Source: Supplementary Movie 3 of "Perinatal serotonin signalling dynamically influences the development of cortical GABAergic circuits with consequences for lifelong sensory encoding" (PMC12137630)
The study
The authors image serotonin and neuronal activity in the somatosensory barrel cortex (S1BF) of mouse pups, and test how deleting the serotonin transporter or giving an SSRI affects cortical development.

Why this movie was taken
It is an example of early postnatal cortical activity recorded with the pup's behaviour. Left: infra-red camera view of a head-fixed postnatal day 8 pup (about 30 frames/s), with nose and forelimbs in view; padding and nesting material surround pups. Right: two-photon view of layer 2/3 of S1BF, about 150 µm deep, through a cranial window. Neurons express the calcium sensor GCaMP6s (hSyn promoter; brighter when calcium rises). Calcium imaging in the study was at 30 Hz over 643 × 643 µm. The authors score continuous movement as wakefulness, immobility as quiet sleep and sharp twitches as active sleep. Genotype or treatment, playback speed and whether the images were motion-corrected are not stated for this movie; no clock or scale bar is visible.

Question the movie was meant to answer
What does calcium activity across the imaged field look like over time, how widely is it shared, and what is the pup doing meanwhile?

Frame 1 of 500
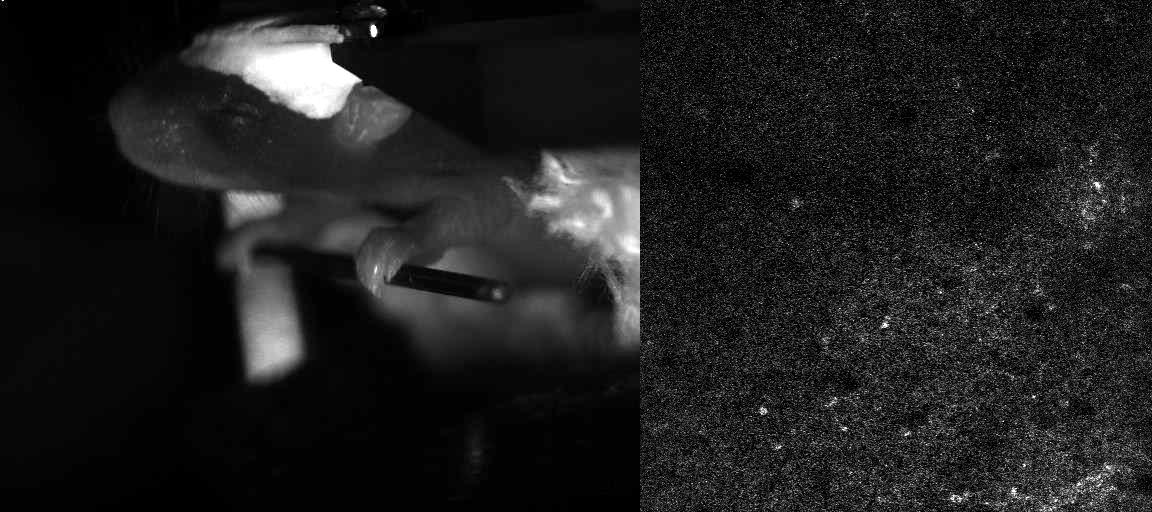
The layer 2/3 network in this pup's barrel cortex is nearly silent at this moment, with only a scattering of cell bodies and short process-like fragments holding enough calcium to make GCaMP6s stand out from a dim, noisy field. Hazier signal in two patches near the edge of the field probably comes from neuropil, the mesh of dendrites and axons, though uneven expression or focus could also produce it. Small dark gaps are probably blood vessels or cells without sensor.

Spiking opens voltage-gated calcium channels, and GCaMP6s reports that calcium within a fraction of a second but dims over a second or more, so the glow outlasts the spikes. In other work on rodents around this age, activity comes in intermittent bursts shared by many neurons, driven by thalamic input from whiskers and twitching muscles and by local recurrent connections. Maturing GABAergic inhibition then breaks this synchrony into sparser firing, a transition that serotonin may tune, which is why the study perturbs its transporter.

The head-fixed pup has a forepaw resting over a rod. One still cannot separate quiet sleep from a pause in wakefulness or between twitches; the coming frames can show whether network events accompany movement.

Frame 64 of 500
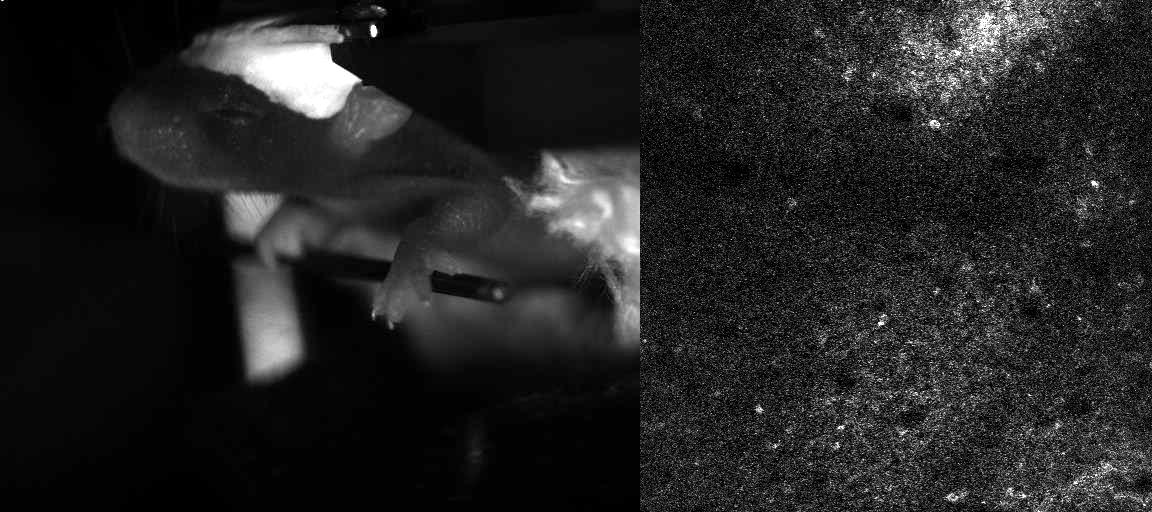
A local ensemble in layer 2/3 has switched on while most of the imaged cortex stays quiet. GCaMP6s signal starts to climb at about frames 16–20, is strong by 33, peaks near 42 and dims only slightly by 64. The patch is nearly 200 µm across and cut off by the field edge, about the scale of one barrel column. Its mostly diffuse glow suggests calcium in many dendrites and axons, and one cell body at its border is recruited by frame 43. Thalamic drive from one or a few whiskers, amplified by local connections, is a likely cause. Slow sensor decay or continued firing could sustain the signal.

The pup's far forelimb shifts at about frames 8–13, just before the patch rises, so that movement or the arousal behind it could have helped trigger the ensemble; one pairing cannot show cause. The near paw lifts and reaches only at 40–46 and again at 54–60, too late for this patch. The first reach coincides with a weak rise, about 20%, in the hazy patch at the field's corner, and a fainter rise builds in separate tissue from about 52. The other hazy patch fades by about a fifth, so its opening glow may partly have been calcium left from earlier activity. Repeated movement favours wakefulness, but a bout of twitching remains possible.

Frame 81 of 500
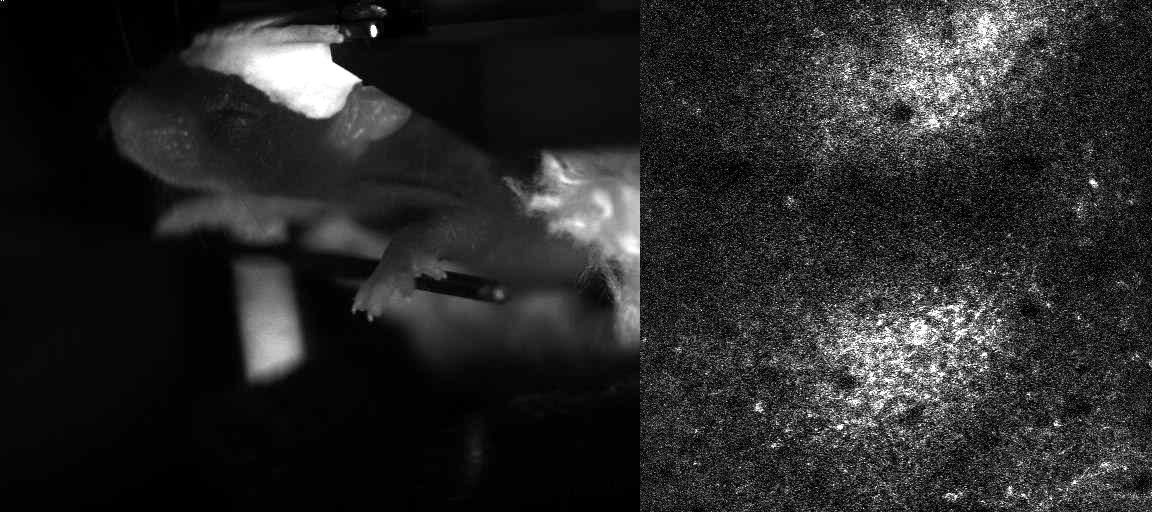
Layer 2/3 has recruited a second, separate ensemble, then reactivated the first. GCaMP6s signal in the new territory had been creeping up; from about frame 64–65 it climbs steeply, is clear by 70 and keeps strengthening to 81. The patch spans roughly 180 by 130 µm, with grainy neuropil and at least one brighter, soma-sized spot emerging within it. From about frame 73 the original patch brightens again and widens, which slow sensor decay cannot explain, so neurons or their inputs there must have fired anew.

Cortex between the patches stays dim across nearly 200 µm. That argues against a wave spreading through adjacent tissue and favours separate thalamic inputs, perhaps to different whisker columns with a less active one between.

The near paw's last large movement ends around frame 60, shortly before the steep climb, and only small shifts follow. The far forelimb starts moving at 76–77 and swings forward under the snout by 81, a few frames after the first patch has begun to re-brighten, so the swing triggered neither rise. Shared arousal, unseen whisker movement or delayed feedback from the near paw could contribute. Sustained movement strengthens the case for wakefulness.

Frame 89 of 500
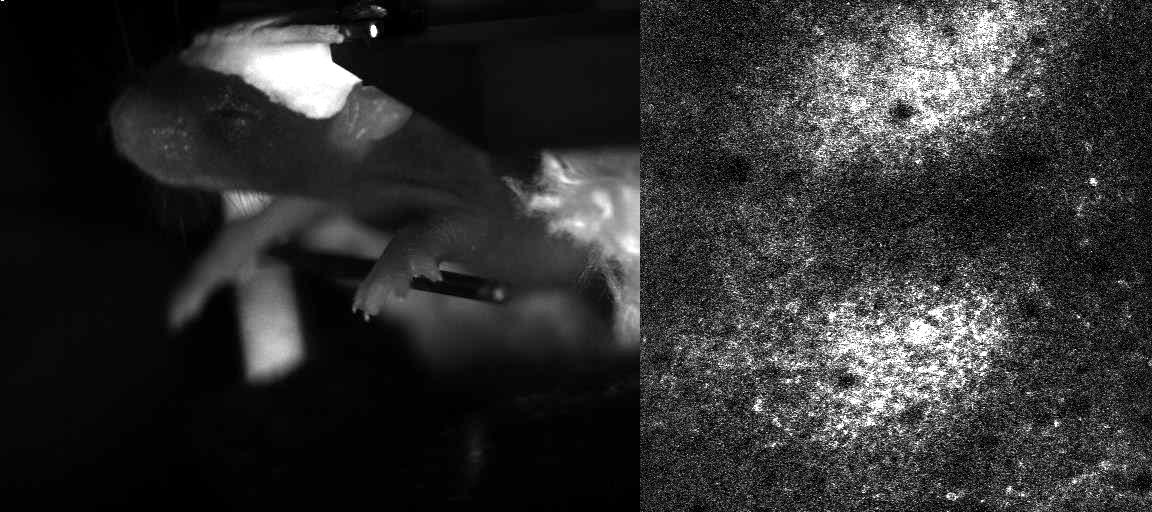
Both layer 2/3 ensembles are still gaining calcium and recruiting their surroundings, so the event is growing quickly from two patches into a widely shared one. Tissue with GCaMP6s signal at least 50% above its opening level expands from about 40% to two-thirds of the field between frames 81 and 89. The first patch's border advances toward the second, and the tissue to one side, which had begun to rise weakly just before 81, is plainly brighter from about 86 and partly bridges the patches there. The middle of the gap lags, rising only slightly, and the dark vessel- or cell-sized holes nearly keep their positions, so local activity explains this better than a global brightness change or tissue shift.

Separate inputs still best explain how the two patches began, but local horizontal connections, or weaker thalamic drive to neighbouring columns, are probably now extending them.

The far forelimb reaches forward from under the snout by frame 83–84, then sweeps smoothly downward, while the near paw stays on the rod. This sustained movement looks more like waking than a sharp twitch. Limb feedback, whisker contact or shared arousal may be adding drive, but the patches were already active.

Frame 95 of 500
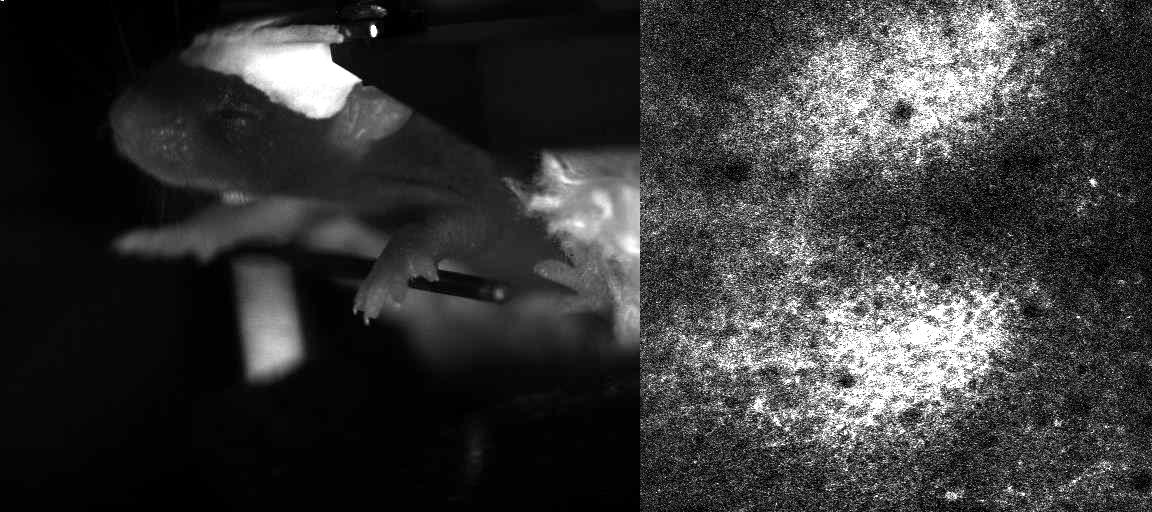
The two ensembles are now spreading outward toward each other: the second gains most, but the first ensemble's border, the flank and the bridge are climbing too. GCaMP6s rises through frames 91–95 until many pixels in the second patch's core saturate the display, hiding its true peak and swallowing the soma-sized spot. The first patch's core gains less than a tenth, whereas its inner border gains about a fifth and the bridge about a half. Tissue farther from both patches rises later, so this looks like graded recruitment from active borders.

The middle of the gap still lags, so recruitment is directional. Probably some neighbouring columns receive horizontal or thalamic excitation while others are weakly driven or held down by inhibition; calcium imaging alone cannot separate these.

The far forelimb withdraws under the chin by 91–92, then extends forward by 95, and what is probably a hind paw emerges beside the nesting material from about 91. Repeated movement involving several limbs further favours wakefulness. Body feedback or arousal may help sustain the rise, which was already under way.

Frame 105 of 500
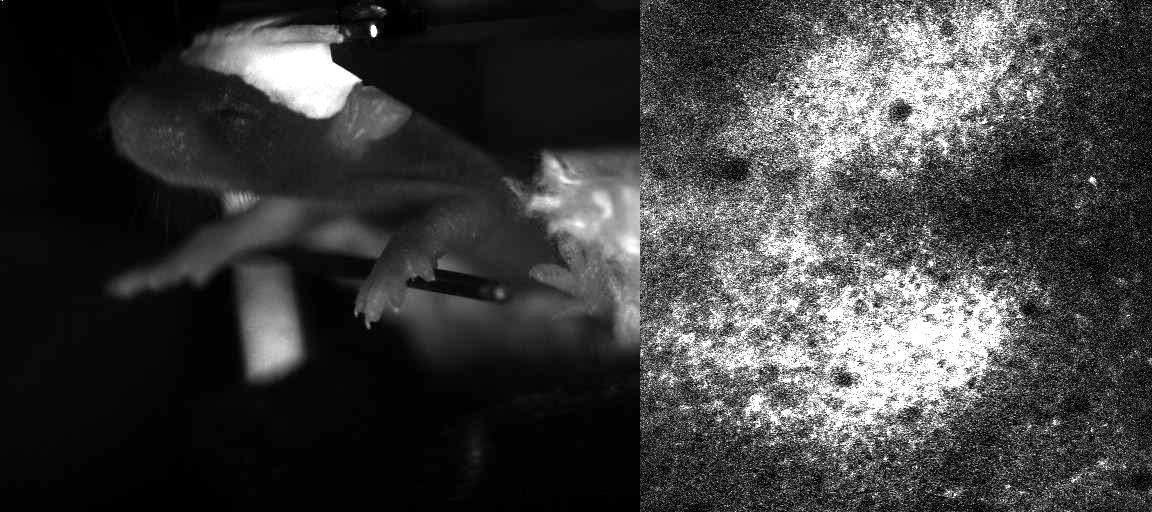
The second ensemble is still drawing in its flank, and the link to the first is strengthening, so the two now form a C-shaped active region around a quiet core. GCaMP6s climbs from frame 95 to 105 across the flank, which turns patchily bright out to the field edge, and a small focus in the bridge brightens. The first ensemble gains only modestly. Many soma-sized dark spots now stand out in the bright tissue, suggesting that dendrites and axons carry much of this signal while some cell bodies, or their sensor-free nuclei, remain dim. The gap core's persistent dimness still fits weak drive or local inhibition.

The far forelimb completes a stroke: it sweeps down by 97–98, tucks under the chin at 100 and extends again by 105. With the similar earlier cycle, this resembles paddling and strengthens the case for wakefulness. Calcium rises without visible stroke-by-stroke pulses, but GCaMP6s would blur these, so stroke-linked input remains possible alongside sustained arousal or whisker drive.

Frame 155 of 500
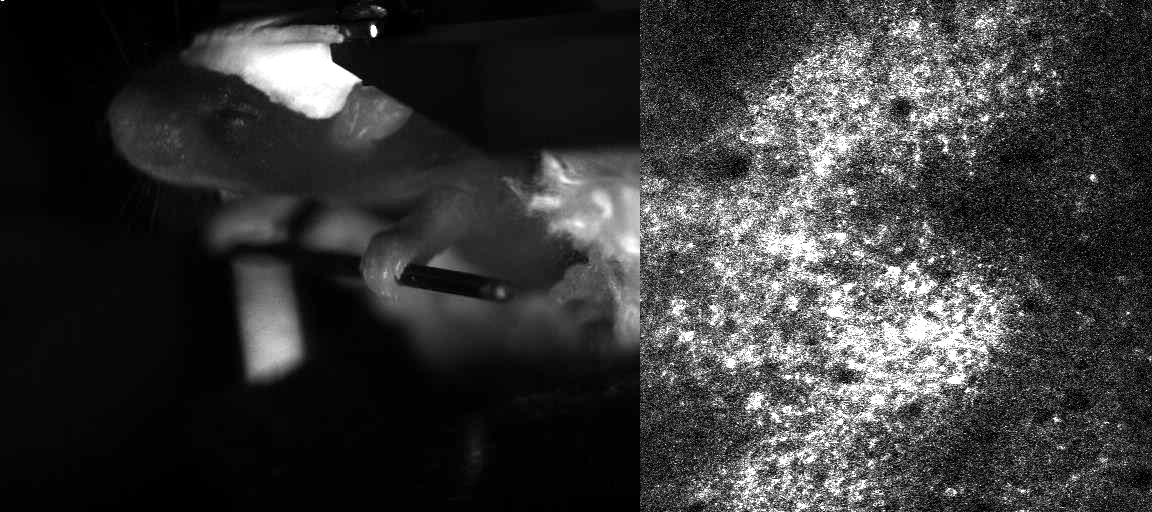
The second ensemble has passed its peak and is losing calcium while layer 2/3 recruits a third territory, so activity is being handed on rather than shutting down. GCaMP6s holds near its maximum in the second patch through about frame 122, then its diffuse neuropil glow slowly thins and exposes many bright, soma-sized spots, some of them already emerging by 113–122. Cell bodies therefore participate more than the dark holes at 105 suggested; probably their calcium clears more slowly than that in fine processes, or they keep firing. The first patch turns similarly grainy, and the bridge remains active around the still-dim gap.

The third patch is clear by 147 and stronger by 155, beyond the second patch's far flank and cut off by the field edge. It could reflect horizontal spread or new thalamic drive.

The far forelimb keeps paddling. The near forelimb visibly shifts by 138 and then withdraws, its paw curling over the rod by 155, while the hind paw pulls back. This movement begins before the third patch is clear, so limb feedback or arousal may contribute, but one coincidence cannot show cause.

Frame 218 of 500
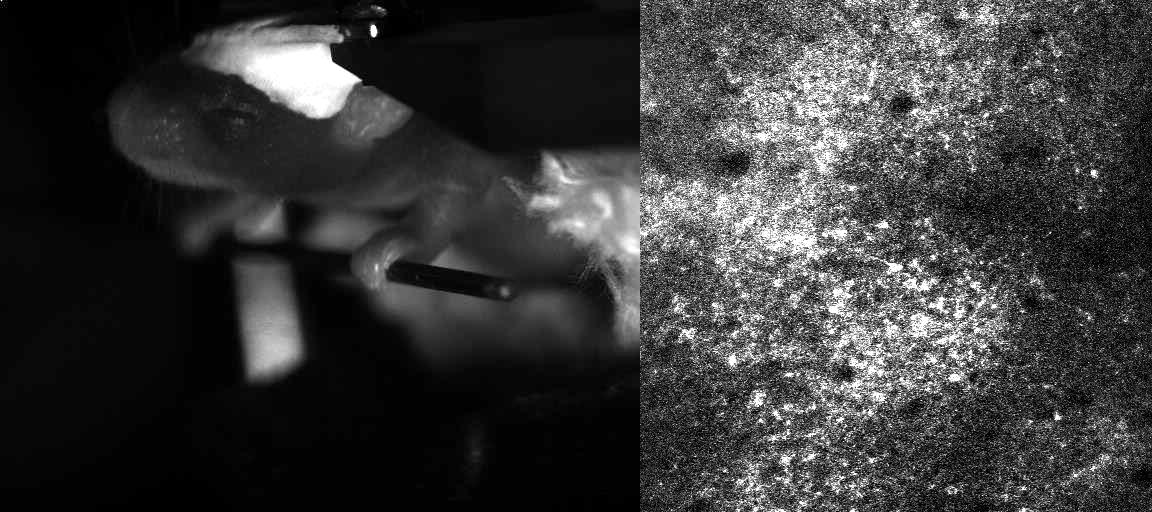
Layer 2/3 is shifting its activity back toward the first ensemble: the second and third territories lose calcium while tissue around the first is driven anew. The third patch stays bright to about frame 165, then thins, and by 218 both it and the second are mostly bright soma-sized spots in dimmer neuropil, consistent with fading input and slow calcium clearance or residual firing in cell bodies.

Diffuse GCaMP6s signal strengthens in the bridge toward the field edge from about 155–165, and weak rises follow at about 171 in the opposite corner and in the dim tissue beside it. Then, at 187–188, the first patch and the previously dark corners on both sides of it rise together, nearly completing the climb by 205. The second patch's spots stay sharp, arguing against defocus. This near-simultaneous, neuropil-dominated rise probably reflects fresh shared input, thalamic or long-range. The gap core stays relatively dim.

The far forelimb strokes forward at 157–163, overlapping the bridge's rise, and again only at about 200–207, after the first patch has re-ignited. A small jolt of the near forelimb and body at 188 coincides with that onset, so movement and input could share a common cause. The near paw otherwise holds the rod. Continued paddling favours wakefulness.

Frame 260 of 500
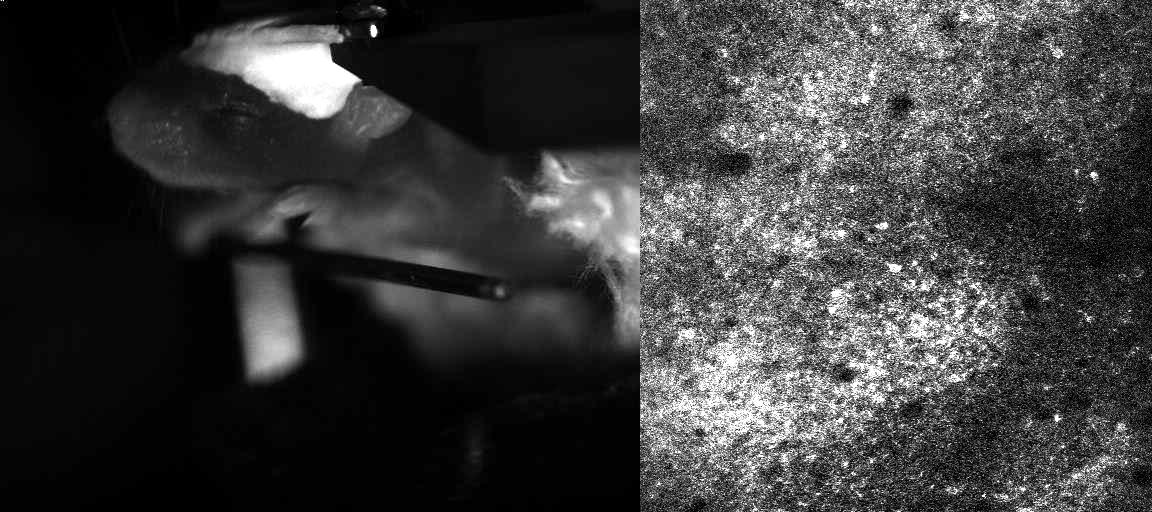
Layer 2/3 has abruptly recruited a fresh territory after a lull. From 218 to 250 the second and third ensembles and the bridge lose calcium, while the first patch is briefly refreshed, gaining about a tenth between roughly 224 and 240. Then, from about 252, diffuse GCaMP6s signal more than doubles by 260 across nearly 200 µm of dimmer tissue beside the second patch's flank and overlapping the third patch's edge. The onset is about as quick as those of the first and third patches and faster than the gradual filling of the bridge. Its mostly diffuse texture suggests synchronous input, probably thalamic. The second patch also rises from about 254 and turns hazier, perhaps sharing that drive. Its softened spots could reflect slight axial brain movement, but a focus shift alone poorly explains such local brightening.

The far forelimb strokes at about 230–240, after the first patch's small rise has begun. The near paw is still on the rod at 253, stirs at about 254–257 and lifts off under the chin by 259–260. The calcium rise therefore starts slightly before the lift, so feedback from it did not start the event, although shared arousal or unseen whisker movement could have.

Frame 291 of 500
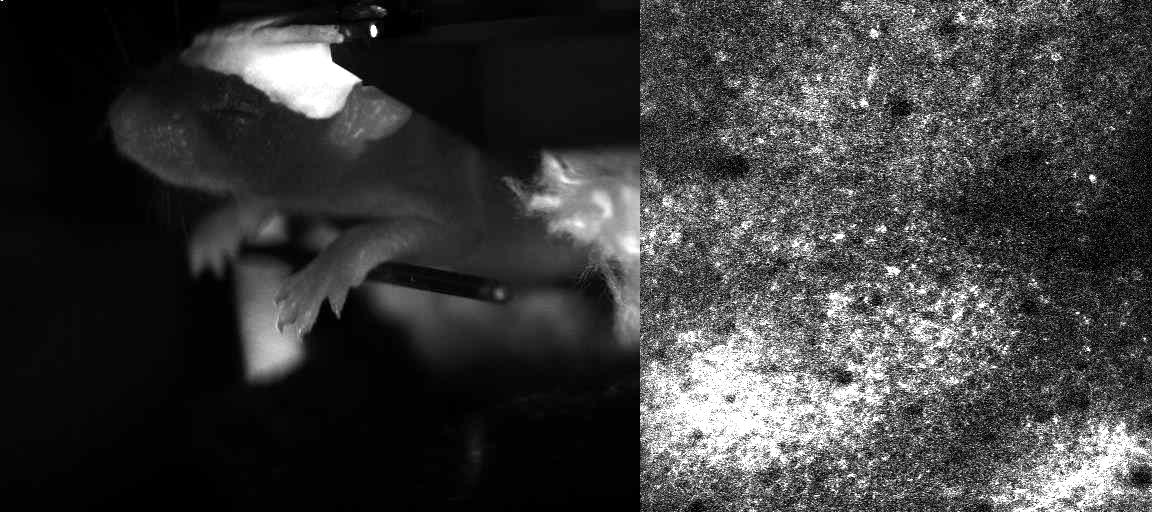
Layer 2/3 reaches its strongest overall activity so far, then condenses into two hot spots as the tissue around them fades. GCaMP6s strengthens in the neuropil at one field edge to about frame 275, close to display saturation, before easing slightly. A second focus in another corner starts to rise at 259, is clear by 265 and persists to 291. At the peak, around 270, nearly 90% of the field is at least 50% above its opening level. The central patch and the tissue toward the corner also rise until about 270, the delay growing from the edge territory to the corner over roughly a quarter of a second at 30 Hz. Fast spread or staggered inputs, probably thalamic, could each explain that order. Afterwards the central patch and the tissue farther off fade faster and turn grainy, while the two foci hold; that difference argues against a global brightness change.

The near paw comes down by 262–265, draws back at 270 and extends over the rod from 275, while the far forelimb keeps stroking. The corner lights up as the near paw is in motion, so movement overlaps this onset and further favours wakefulness. Both foci outlast the near paw's settling, which slow sensor decay or continued input could explain; arousal, limb feedback and whisker drive remain inseparable.

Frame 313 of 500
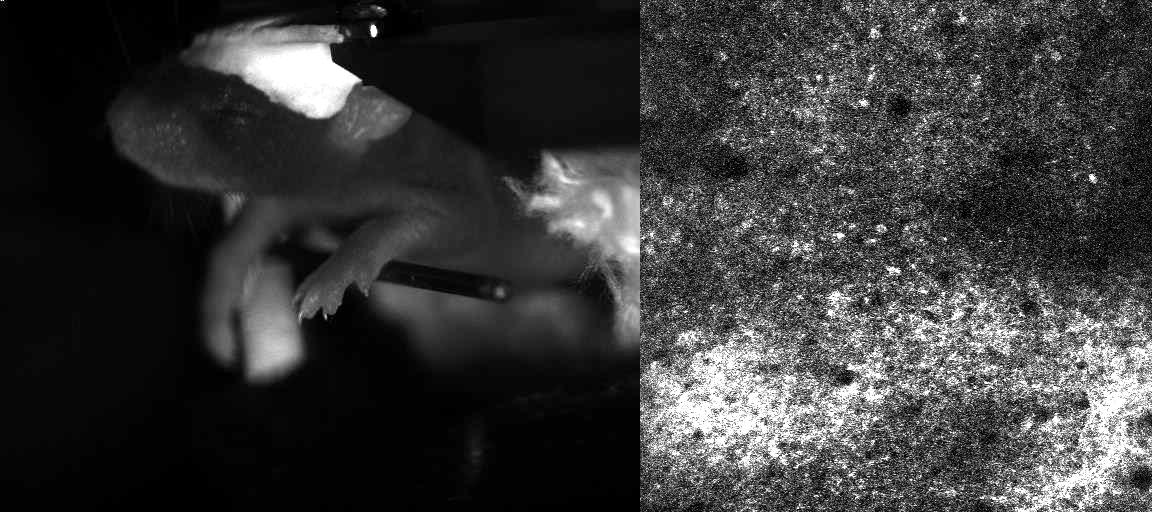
The corner ensemble is recruiting its neighbours, and the dim tissue that separated it from the central patch is partly closing. GCaMP6s starts to rise along the corner's border at about frame 295, strengthens through 302–306, and by 313 the bright territory has gained roughly 200 µm along the field edge, with weaker signal reaching the central patch, whose near flank turns hazy again. A strip beside the corner leads by a few frames, but most of the new territory rises almost together, as quickly as the earlier patches. That fits a shared thalamic input to a neighbouring column, or fast horizontal excitation, better than a slow creeping front. The signal is mainly neuropil, with a few soma-sized dark holes standing out. Tissue past the new border stays dim. The opposite hot spot meanwhile thins slightly, yet about nine-tenths of the field remains above its opening level.

The far forelimb reaches forward by 295, sweeps down by 298 and stays lowered; this stroke coincides with the onset. The near paw lifts only around 305–306, then re-extends. That lift cannot have started the recruitment, though the stroke or arousal might have contributed.

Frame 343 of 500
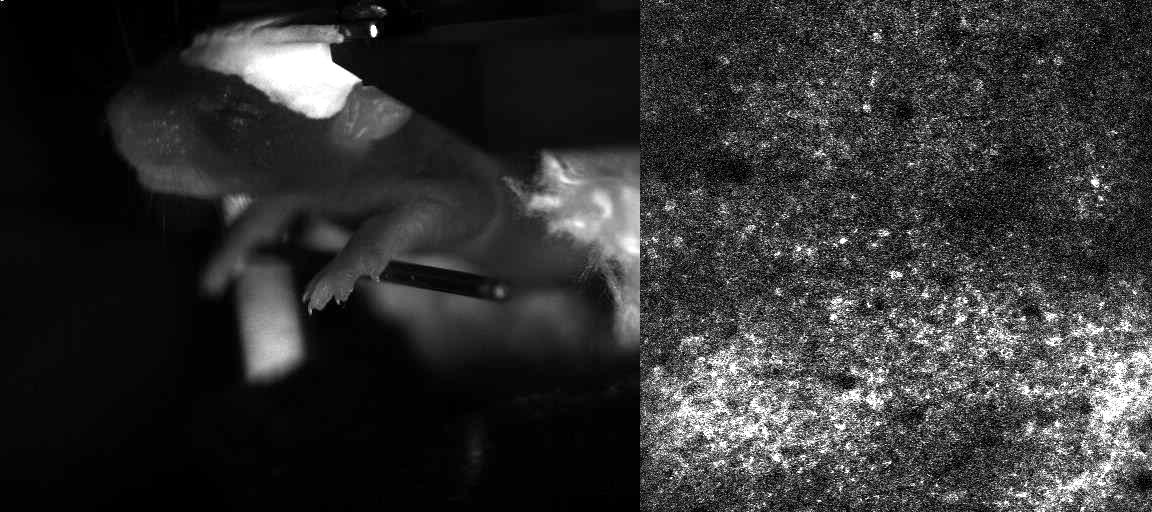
Layer 2/3 is now losing calcium across its strongly active territories, while a last, weak recruitment creeps into tissue that had stayed quiet. The corner ensemble's extension crests at about frame 318, and from 313 to 343 GCaMP6s thins steadily in the hot spot and central patch, with bright grains and soma-sized spots persisting. Meanwhile the far side of the dim gap and the hazy patch beyond it rise slowly from about 306, by roughly a third and a half. This rise continues outward from the extension and takes about three times as long as the earlier onsets, which suggests weak horizontal spread or weak thalamic drive. The tissue shifts by several micrometres after about 330, so focus may add to it, but half the rise comes first. Excitatory drive has probably weakened elsewhere; inhibition or synaptic depression could end it, but this signal cannot tell them apart.

The pup holds its far forelimb lowered until about 328, with only small near-paw shifts, then draws the limb up from about 330. The fade thus begins during a pause, fitting reduced limb feedback or arousal, and renewed movement has not visibly reversed it by 343. The brief pause alone does not indicate sleep.

By 343 the lower snout outline also changes, possibly from jaw movement. A few spots stand out in the quiet tissue from 338, perhaps individual cells firing, though tissue displacement makes a focus change possible.

